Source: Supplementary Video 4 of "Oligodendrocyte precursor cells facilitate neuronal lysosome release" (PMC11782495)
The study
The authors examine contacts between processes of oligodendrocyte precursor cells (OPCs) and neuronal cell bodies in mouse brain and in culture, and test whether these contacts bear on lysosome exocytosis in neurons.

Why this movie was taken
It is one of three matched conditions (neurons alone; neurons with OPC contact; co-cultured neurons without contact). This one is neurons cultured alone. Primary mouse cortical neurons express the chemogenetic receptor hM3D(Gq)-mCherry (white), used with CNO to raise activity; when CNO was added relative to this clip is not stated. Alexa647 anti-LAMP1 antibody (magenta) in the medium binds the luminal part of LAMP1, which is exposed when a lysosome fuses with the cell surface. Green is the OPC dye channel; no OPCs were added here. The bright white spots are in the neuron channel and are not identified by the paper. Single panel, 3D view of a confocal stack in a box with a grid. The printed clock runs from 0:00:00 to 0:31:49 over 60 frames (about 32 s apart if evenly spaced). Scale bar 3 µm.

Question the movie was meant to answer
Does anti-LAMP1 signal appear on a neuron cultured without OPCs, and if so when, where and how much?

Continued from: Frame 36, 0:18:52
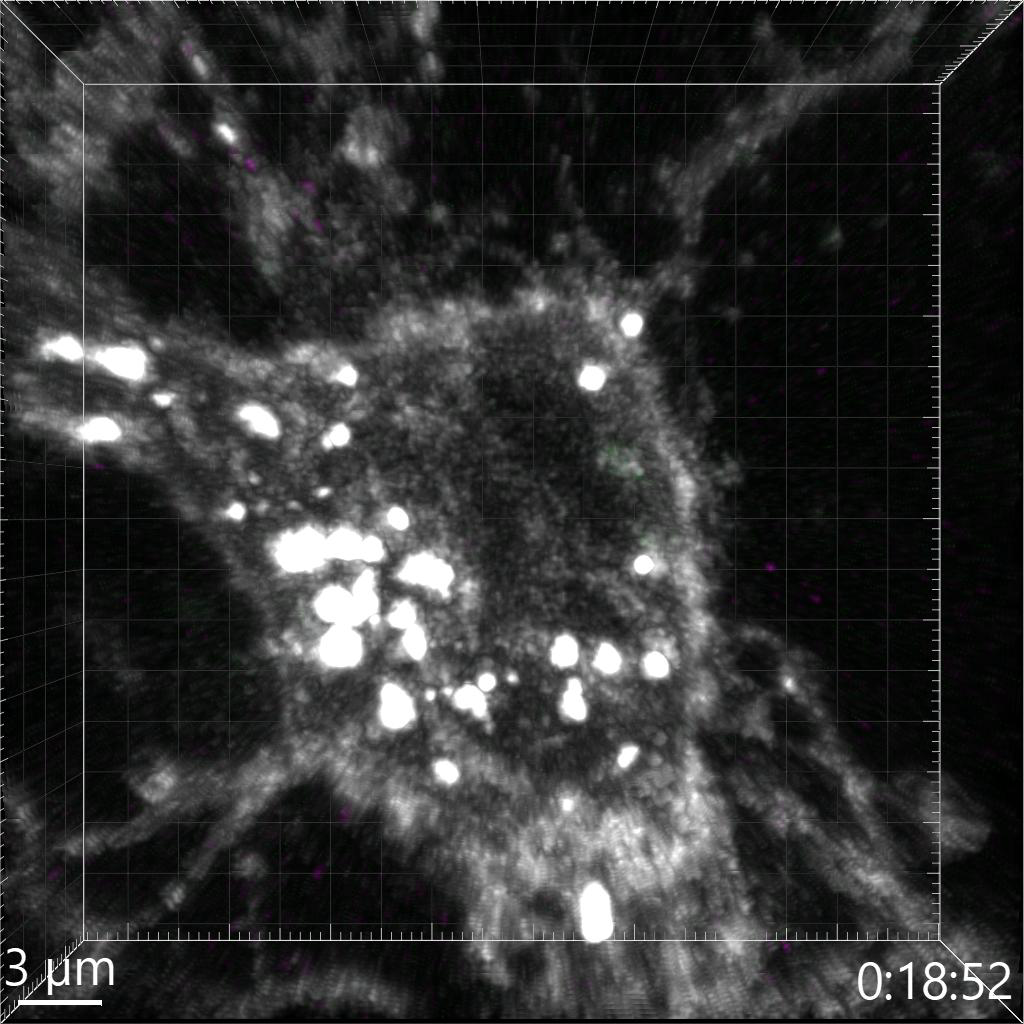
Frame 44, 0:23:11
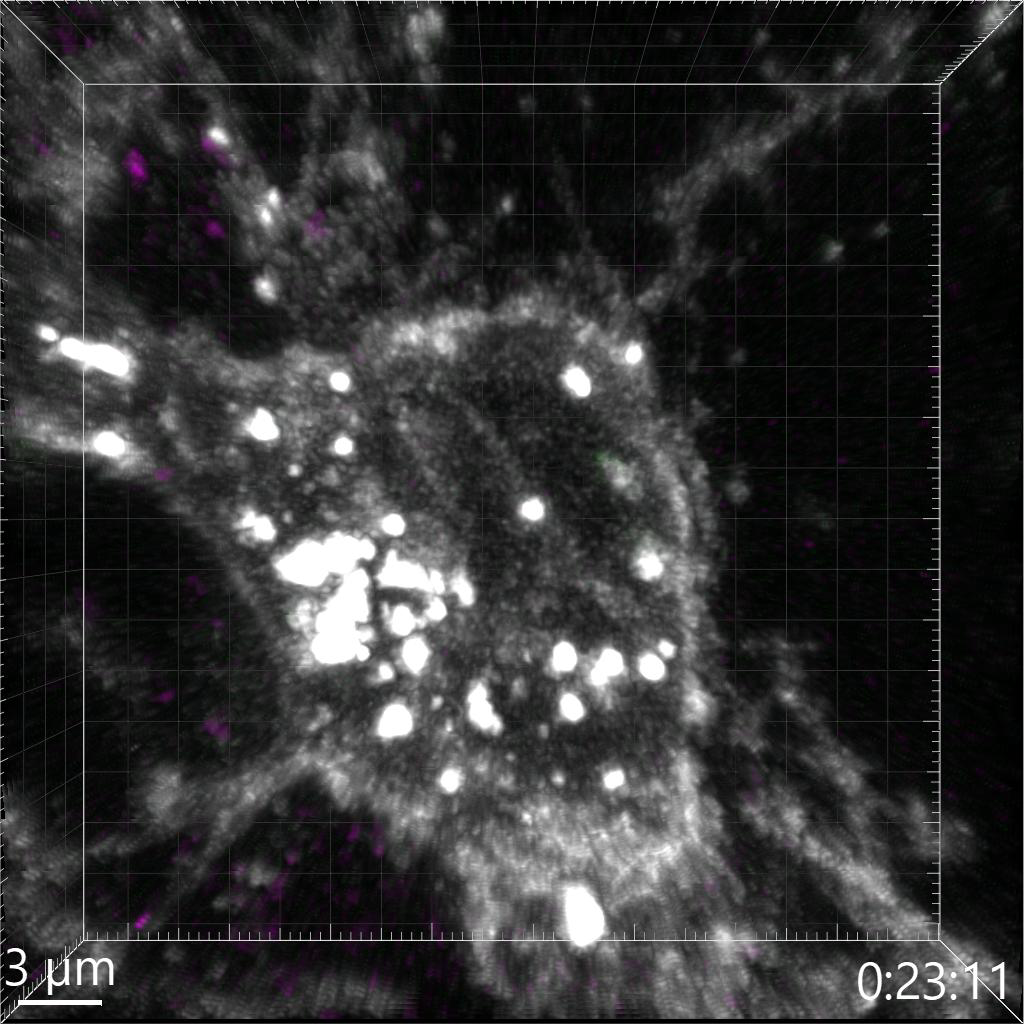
Something different is happening outside the soma: anti-LAMP1 now stays. One spot beside the beaded distal neurite can be followed in every frame from 20:29 to 23:11. It lies in the gap about 2 µm from the neurite, and brightens to 22:39. A second, weaker spot recurs on a neighbouring mCherry-positive process from 21:34. Lasting surface LAMP1 on processes would look like this, but label on bare ground below the basal flank rises about eightfold over the same interval and covers more area, so antibody settling on the dish, debris or fine unlabelled processes could explain much of it. The neurite's brighter mCherry bodies partly reflect the return of the imaged depth, not necessarily new arrivals. The soma still has no lasting spot.

Inside, a bright body leaves the soma margin and crosses about 4.5 µm to the centre by 19:57, at roughly 0.07 µm/s, then parks. It is probably the carrier thought to have run outward earlier, though a dimmer body remains at the margin. On the crowded side, separate bodies pack into a nearly continuous mass by 21:01, and a neighbouring body spreads into a chain. Transport and docking would suit this, as would overlap in depth, without detectable fusion at the soma surface.

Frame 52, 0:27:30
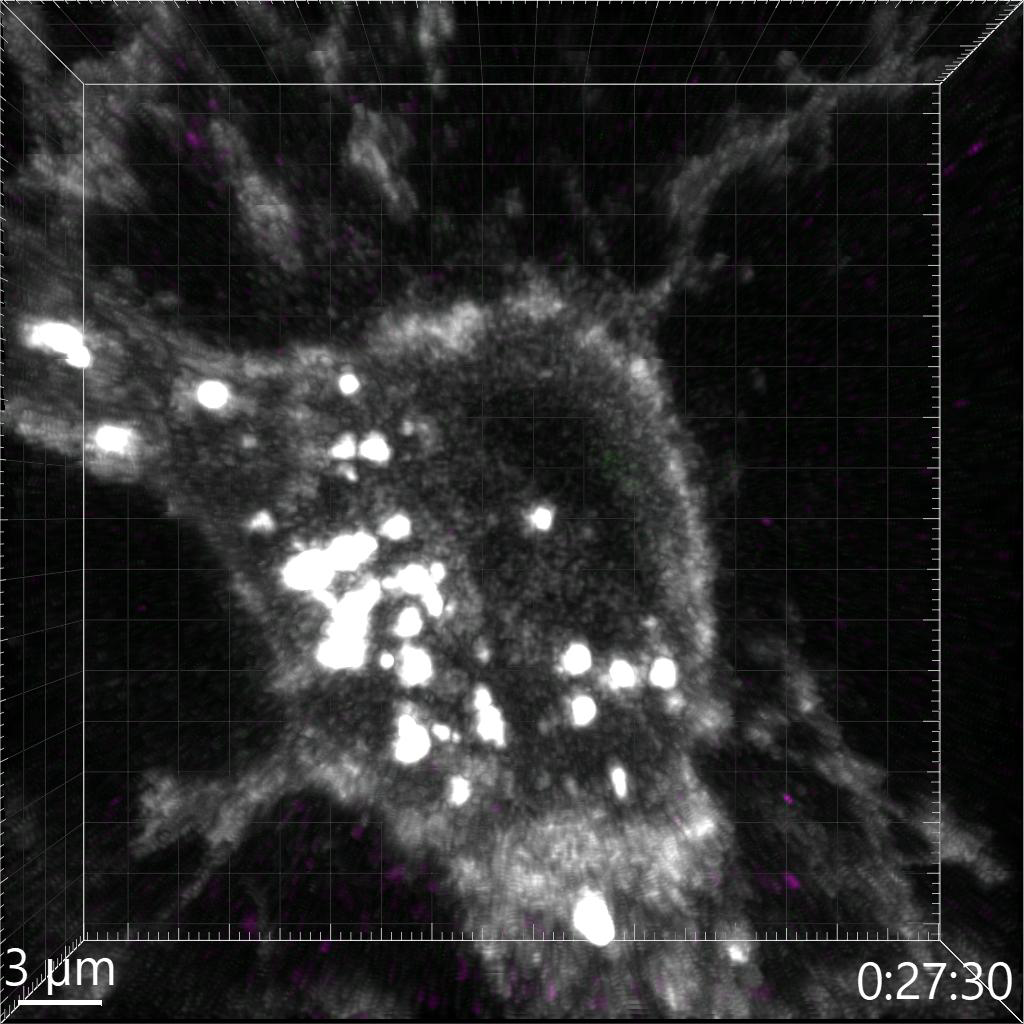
The brightest anti-LAMP1 spot now moves. Between 23:43 and 24:48 it crosses about 2.4 µm of the gap to the distal neurite and merges in outline with another spot against an mCherry body. It is brightest at 24:48 and faint by 27:30, seven minutes after it was first clear. Such movement argues against antibody fixed to the dish. LAMP1 on a thin unlabelled process, a released vesicle or loose debris would all fit, so fusion in the neurite is not shown. The weaker spot on the neighbouring process holds to 26:58 and is better placed. On the soma, one faint spot near the crowded flank lasts from 24:16 to 25:53, though in this projection it could lie beneath the cell.

After 26:26 anti-LAMP1 falls almost everywhere, including over bare ground, while the distal neurites and dim interior fade. A shift in depth explains this better than LAMP1 retrieval.

Transport continues. In the thick process, one body moves about 2 µm outward while a lower neighbour stays put. Near the crowded side, a body appears at 25:53, just as one vanishes about 6 µm away near the far margin; a run near 0.2 µm/s could link them, as could changing depth. It settles beside another body by 26:58. The crowded mass opens again into separate outlines by 25:53, so its packing was at least partly reversible docking or overlap.

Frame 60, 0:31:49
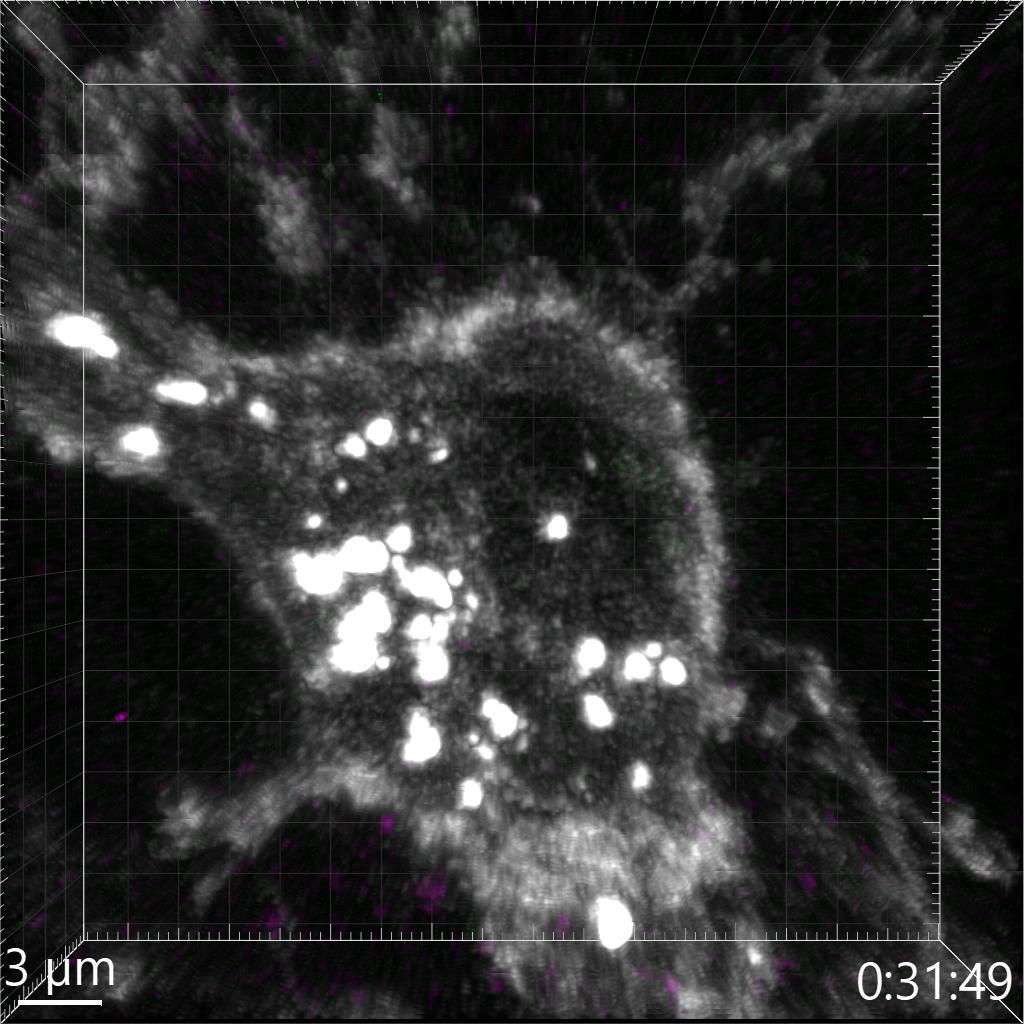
The recording ends with this neuron, cultured without OPCs, showing no bright, lasting LAMP1 exposure on its soma after nearly 32 minutes. Faint specks touch the far soma margin at 29:07 and 31:49, but nothing holds between. The spot beside the distal neurite is lost by 28:02, but those neurites stay at about half their earlier brightness because the imaged depth has shifted, so its loss says little about the cell. Meanwhile one spot holds from 26:58 to the end in the gap between the soma and its thin basal-side neurites, and label below the basal flank rises again after 29:39. Persistence is therefore not enough to identify fusion. Exocytosis on the soma was probably rare or below detection here; unknown CNO timing and unmeasured calcium limit that reading.

Transport never stops. A soma body apparently runs about 4 µm into the thick process by 28:02 (roughly 0.1 µm/s), and merges in outline with another. A small body separates by 30:12 and heads back somaward. Another body appears at the far margin at 29:39, wavers there, then probably descends to join the basal row by 31:49. A thin curved strand links clusters at 31:16, perhaps a membrane tubule. The mCherry bodies are thus mobile without detectable delivery to the soma surface.

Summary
This cortical neuron, cultured without OPCs, carries membrane hM3D(Gq)-mCherry, through which CNO can raise activity. If its lysosomes fused with the cell surface, exposed LAMP1 would bind antibody from the medium. For about 16 minutes anti-LAMP1 appears only as isolated specks, mostly off the cell. From 16:42 it rises, chiefly over bare ground below the basal flank and around a distal neurite. One spot beside that neurite is followed from 20:29, moves about 2.4 µm to it between 23:43 and 24:48, and is lost by 28:02 as the imaged depth shifts. The soma gains only brief specks and one faint flank spot lasting about a minute and a half.

The mCherry bodies, perhaps endolysosomes holding receptor, move throughout. They shift outward in the thick process by 4:19 and partly back by 18:52, and a soma body apparently enters it by 28:02. Those on the crowded side loosen by 12:56, pack by 21:01 and reopen by 25:53. Runs, pauses and some reversals suit motor transport. The imaged depth shifts away by 15:37, returns by about 24:16 and shifts again after 26:26, so individual appearances and losses are uncertain.

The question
Little anti-LAMP1 appears on the cell, and none stays bright on the soma. The frames at 0:00, 7:00 and 12:56 show essentially none. At 23:11 the strongest spot lies beside a distal neurite, with a weaker one on a neighbouring process, but label over bare ground covers more area and rises and falls with them. The movie answers partly: clear for the absence of sustained, bright soma labelling, unclear for the neurites and for weak or brief events. In hippocampal neurons a LAMP2 surface signal returned to baseline within 65 s (PMC5222721), so brief exposure could be missed at 32 s per frame. Antibody over the saturated mCherry bodies could also be hidden. Unknown CNO timing and unmeasured calcium mean activation is unconfirmed. The matched movies also show off-cell spots: with OPC contact they are present from the start, and in co-culture without contact lasting spots build up on neurites. One cell per condition, with different display settings, cannot establish an OPC effect.

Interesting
First, anti-LAMP1 rises on apparently bare ground late in the movie, though the early frames showed the same fibres more brightly without it. Settling antibody is most likely; released vesicles or fine unlabelled neurites are possible, and the spot that moves to the neurite favours something mobile. Confidence is high in the increase, low in its cause. An isotype control, cell-free dishes and a membrane dye would separate these.

Second, mobility differs among mCherry bodies. A large basal body keeps its place relative to the soma almost throughout, while smaller ones run micrometres. Large endolysosomes may be tethered or crowded, or some bodies may be aggregates. Confidence is moderate. LysoTracker, tagged LAMP1 and tracking, with nocodazole to remove microtubules, would test this.

Third, bodies on the crowded side are distinct at 12:56, nearly continuous at 23:11 and separate again in outline, though still clustered, at 31:49. Reversible dynein-driven gathering with docking could explain it, as could overlap as the imaged depth shifted. Confidence in the mechanism is low. Higher axial resolution, dynein inhibition and a content-mixing assay, with and without CNO, would distinguish these.

